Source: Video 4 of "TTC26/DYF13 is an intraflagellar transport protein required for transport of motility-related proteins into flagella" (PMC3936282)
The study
The authors ask what TTC26/DYF13, a putative intraflagellar transport protein, does in cilia and flagella, using mouse cells, zebrafish embryos and the alga Chlamydomonas. In zebrafish they inject an antisense morpholino at the one- to two-cell stage to knock down ttc26.

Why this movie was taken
It is the knockdown half of a pair; the companion movie shows a control embryo. It is a dorsal view of Kupffer's vesicle, a ciliated organ whose cilia are needed for left–right asymmetry, in a live ttc26 knockdown embryo at the 8–10-somite stage. The frames carry the label "ttc26-MO". Single panel, greyscale differential interference contrast (DIC) with a 63× water objective; there is no fluorescent marker. Recorded at 1000 frames per second for a stated total of 1 s, played at 20 frames per second (1/50 speed). The file has 1000 frames but only about 500 distinct ones, so the real interval between distinct frames is uncertain. No scale is given for the movie.

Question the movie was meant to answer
How do individual cilia in Kupffer's vesicle move, and at what frequency, when ttc26 is knocked down?

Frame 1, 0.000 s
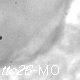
Kupffer's vesicle is a fluid-filled sac in the zebrafish tailbud, lined by epithelial cells that typically each extend one cilium into the lumen. In normal embryos, axonemal dyneins slide the microtubule doublets and make these cilia rotate at tens of beats per second (33.9 ± 3.5 Hz in one study, PMC5383854). Their tilt and their crowding in the anterior dorsal region turn this rotation into a net circular flow, which biases asymmetric signalling, including Nodal activity, to the left. Intraflagellar transport carries building material such as tubulin and motility components into the cilium. Knocking down ttc26, a putative member of that machinery, therefore tests whether the cilia still form and, if they do, whether they beat at a normal rate and with a normal waveform. A short cilium or one with poorly supplied motors could each weaken flow.

Here the vesicle has opened a lumen, and at least one cell still carries a cilium. It is barely visible in DIC and stands out only against the constant background, as a thin shaft rooted on the pale strip just inside the dark band of the wall. It leans into the lumen at roughly 80° to the wall in projection. The dark band itself is probably part of the epithelial wall rather than a layer of cilia. One frame cannot tell beating from paralysis.

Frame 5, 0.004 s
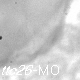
The cilium holds its position for these 4 ms, leaning into the lumen at about 80° to the wall from a fixed base. Its shaft turns by only a few degrees, within what can be measured, and more of its length comes into view, so it is probably lying a little more squarely in the focal plane. The dark shading of the wall shifts slightly, but the cilium stands apart from it, on the lumen side.

The short interval matters. A cilium turning at 30 beats per second, typical of normal vesicles, would need about 33 ms per cycle and cover only about one-eighth of it in 4 ms. So this stillness does not indicate paralysis after ttc26 knockdown; it could be the turning point of a beat, and judging frequency requires seeing the shaft leave this position and come back.

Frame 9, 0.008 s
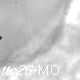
The cilium still has not begun a stroke: its shaft can be followed from base to tip and stays within a few degrees of the same lean into the lumen. It is therefore in focus and of clearly visible length, so a missing or out-of-plane cilium does not explain the lack of movement here. The wall and the tissue outside it flicker slightly in contrast together, which is not ciliary movement.

By now about 8 ms have passed. A cilium rotating steadily at 30 beats per second would have gone through about a quarter of its cycle, enough to swing visibly. This cilium is thus either slow or dwelling at one end of its beat; paralysis also remains possible until it is seen to move.

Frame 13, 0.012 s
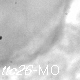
The cilium begins to bend without swinging. Its base stays put and its average lean into the lumen is unchanged, but the shaft now takes a shallow S-curve, with the outer half slightly offset from the inner half. Bending of this kind usually reflects dynein force acting unequally along the axoneme, so the motors may be active, although a passive bend or a tilt out of the focal plane could look similar.

The dark band of the wall also narrows and sharpens, but that belongs to the flicker shared with nearby tissue and should not be read as a cilium. At 30 beats per second a normal cilium would be more than a third of the way through its cycle after 12 ms, so this one is lingering at the lumen-facing end of its range after ttc26 knockdown.

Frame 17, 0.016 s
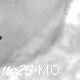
The cilium is still dwelling. After 16 ms it leans into the lumen at the same angle, within about 10° of where it started, while its outer part becomes fainter, probably because the tip is tilting out of the focal plane. The dark band of the wall broadens and narrows in step with tissue outside the vesicle, which suits slight vibration or lamp flicker rather than beating.

At 30 beats per second, 16 ms would cover about half a cycle, enough to carry a rotating cilium to the opposite side of its path. This one has not left its side. A pause, a slow stroke or an immotile cilium all fit so far, and a longer stretch is needed to tell which.

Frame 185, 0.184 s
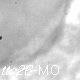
The cilium is motile: it ends its pause and swings repeatedly about its fixed base. From about 36 ms it makes a weak, foreshortened swing toward the wall, peaking near 50 ms. It then sweeps from leaning into the lumen to lying nearly parallel to the wall by 96 ms, an arc of roughly 85°. A third, slower sweep takes from about 120 to 168 ms. After each large sweep the shaft dims or vanishes for several milliseconds and reappears leaning into the lumen, as it does at 0.184 s. Its return therefore probably passes outside the focal plane, as on a tilted, roughly conical path.

So ttc26 knockdown has left this cilium with working dynein, but its beat is slow and uneven. Its three swings are spaced about 46 and 72 ms apart, whereas cilia in the companion control embryo turn about 26–31 times per second and would have completed four or five cycles. The strokes also differ in speed and reach, which suggests poorly coordinated motor activity rather than simply a lower steady rate.

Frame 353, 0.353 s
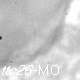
The cilium keeps beating, but its swings vary in size from one to the next. It makes a partial swing that stops near upright at about 208 ms with its outer half bent toward the wall, then a full sweep to lie along the wall by 264 ms. A partial swing follows near 302 ms, and then a pause of about 25 ms leaning into the lumen. At 0.353 s it is swinging toward the wall again, and the dark smear in the lumen is its shaft passing near upright.

The partial swings turn back within the focal plane, so they look more like a wobble to and fro than a full rotation. Successive swings peak about 38–56 ms apart, slower than the roughly 32–39 ms cycles in the control embryo, and only one of the three is full-sized. A normal motor set would be expected to repeat the same path each cycle, so uneven dynein supply or regulation after ttc26 knockdown is a plausible cause, though motors are not seen here.

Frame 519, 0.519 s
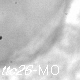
The cilium's rhythm breaks down further here. The swing under way at 0.353 s stops near upright at about 360 ms, and the cilium falls back to dwell leaning into the lumen until about 406 ms. It then becomes short and hard to follow, probably tilted out of the focal plane, and comes to lie along the wall from about 450 to 478 ms. It reappears leaning into the lumen by 490 ms and sweeps steadily back toward the wall, approaching it at 0.519 s. The smear in the lumen at 0.503–0.505 s is the shaft passing near upright in this sweep; it leaves that spot because the cilium has moved on toward the wall.

Apart from the sweep now ending, only one short swing and one long, faint excursion fit into these 166 ms, where a control cilium would make four or five turns. Dynein can still drive a wide sweep, roughly 70° in about 29 ms, so the cilium seems able to move but not to start each new stroke on time.

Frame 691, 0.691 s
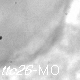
The cilium alternates large and small swings and pauses between them. It reaches the wall at about 526 ms, returns largely out of view, and reappears leaning into the lumen by 546 ms. A weak swing near 562 ms stays on the lumen side of upright, and a pause of about 28 ms follows. It then swings about two-thirds of the way to the wall by 628 ms, makes another weak swing near 672 ms, and at 0.691 s is again dwelling at its lumen-facing position. The dark band of the wall only flickers.

This cilium is therefore active but irregular: four swings in 172 ms, two of them small, at peak-to-peak intervals of roughly 36–66 ms. A control cilium would make about five nearly identical turns. Small swings move the tip through little fluid, and those that turn back along the same path should add little directed flow, because at this scale a stroke that simply reverses cancels itself.

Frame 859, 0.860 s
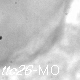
The cilium spends much of this interval paused. It dwells leaning into the lumen until about 718 ms, swings just past upright by about 740 ms with its outer half bent toward the wall, and dims while returning. After a weaker swing near 785 ms it dwells again for about 50 ms, the longest clearly visible hold so far. At 0.860 s a new sweep has begun, and the shaft is already past upright on its way to the wall.

Only two swings finish in 169 ms, neither reaching the wall, where a control cilium would complete four or five turns. Since the start this cilium has made about 14 swings, against roughly 22–27 turns for a control. The shaft stays attached and visible through the pauses, so the deficit here lies in starting and completing strokes, not in losing the cilium. Fluid flow itself is not reported, because no drifting particles cross the lumen and its specks are probably on the optics.

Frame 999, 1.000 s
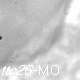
The cilium briefly beats more strongly before the recording ends. It sweeps to lie along the wall by about 880 ms, returns largely out of view, and makes a second wide sweep by about 930 ms. It then reverts to a small swing that stops near upright at 968 ms. From about 985 ms it sets off again, and the steep streak in the lumen at 1.000 s is its shaft, past upright and still heading for the wall.

After ttc26 knockdown this cilium has completed about 17 swings in one second, roughly half of them wide, against a regular 26–31 turns per second for control cilia. Its intervals range from about 36 to 100 ms, so a single frequency describes it poorly. Two wide sweeps in a row show that the axoneme can still produce a near-normal-looking stroke. A patchy supply of motility components by intraflagellar transport would fit that mixture of good and failed strokes, but the movie shows only the motion, in one cilium, and not its cause.

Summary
Kupffer's vesicle normally uses dynein-driven, rotating cilia to push fluid in a circle and bias left-right signalling. Intraflagellar transport supplies those cilia with tubulin and motility parts, so ttc26 knockdown could shorten them, weaken their motors, or both. In this embryo the vesicle kept an open lumen and a steady lining, and one cilium, faint in DIC, beat throughout from a fixed base just inside the wall. It swung between leaning into the lumen, at about 80° to the wall, and lying nearly parallel to the wall. The swings were uneven: wide ones peaked near 0.096, 0.168, 0.264, 0.526, 0.628, 0.880 and 0.930 s, with smaller ones between, and from about 0.45 to 0.48 s the cilium lay along the wall. It also paused on the lumen side, for example at 0.000–0.024, 0.374–0.406 and 0.797–0.846 s. The dark band of the wall only flickered, at about 59 times per second, as did tissue outside the vesicle, so that was vibration or lamp flicker. The kymograph line crosses this cilium's path, so several of its slanted streaks match the sweeps.

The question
The movie answers the question for one cilium. It is motile after ttc26 knockdown, but irregular: about 17 completed swings in 1 s, roughly half of them wide, separated by about 36–100 ms, with no dominant frequency. In the companion control movie, cilia rotate steadily about 26 and 31 times per second, in line with that movie's stated mean of 29.4 ± 7.4 Hz, which supports the time labels. The knockdown cilium is therefore slower and, more strikingly, arrhythmic and variable in reach. After wide swings it often returns out of view, probably along a tilted conical path, while small swings turn back in the focal plane. One cilium in one embryo cannot give the typical frequency or show how many cilia are affected. No scale is given, so whether this cilium is short is not known.

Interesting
1. The cilium mixes full sweeps with failed ones. Knockdown may leave too few or badly placed motors: mice with mutant Ttc26 lack inner dynein arms in about 40% of the motile cilia examined (PMC4207615), and losing some dynein-assembly factors in zebrafish leaves fewer Kupffer's vesicle cilia rotating, with others classed as irregular or immotile (PMC6008050). Confidence is moderate that the beat is abnormal, low on the cause. Stain inner and outer arm dyneins in morphants, mutants and mRNA-rescued embryos, and relate them to each cilium's beat.

2. Pauses occur mainly at the lumen-facing end of the swing, up to about 50 ms. The switch that starts each stroke may fail more often than the stroke itself; part of the apparent pause could be slow motion along the line of sight. Image Arl13b-GFP-labelled cilia at high speed in two focal planes and compare dwell times with controls.

3. Irregular beating should weaken directed flow even though cilia still move. The companion bead movies fit: control beads drift counter-clockwise on average, whereas knockdown beads move but show no net rotation. That is a different recording, and cilium length or number could also contribute. Measure beat regularity, cilium length, flow and later southpaw laterality in the same embryos.

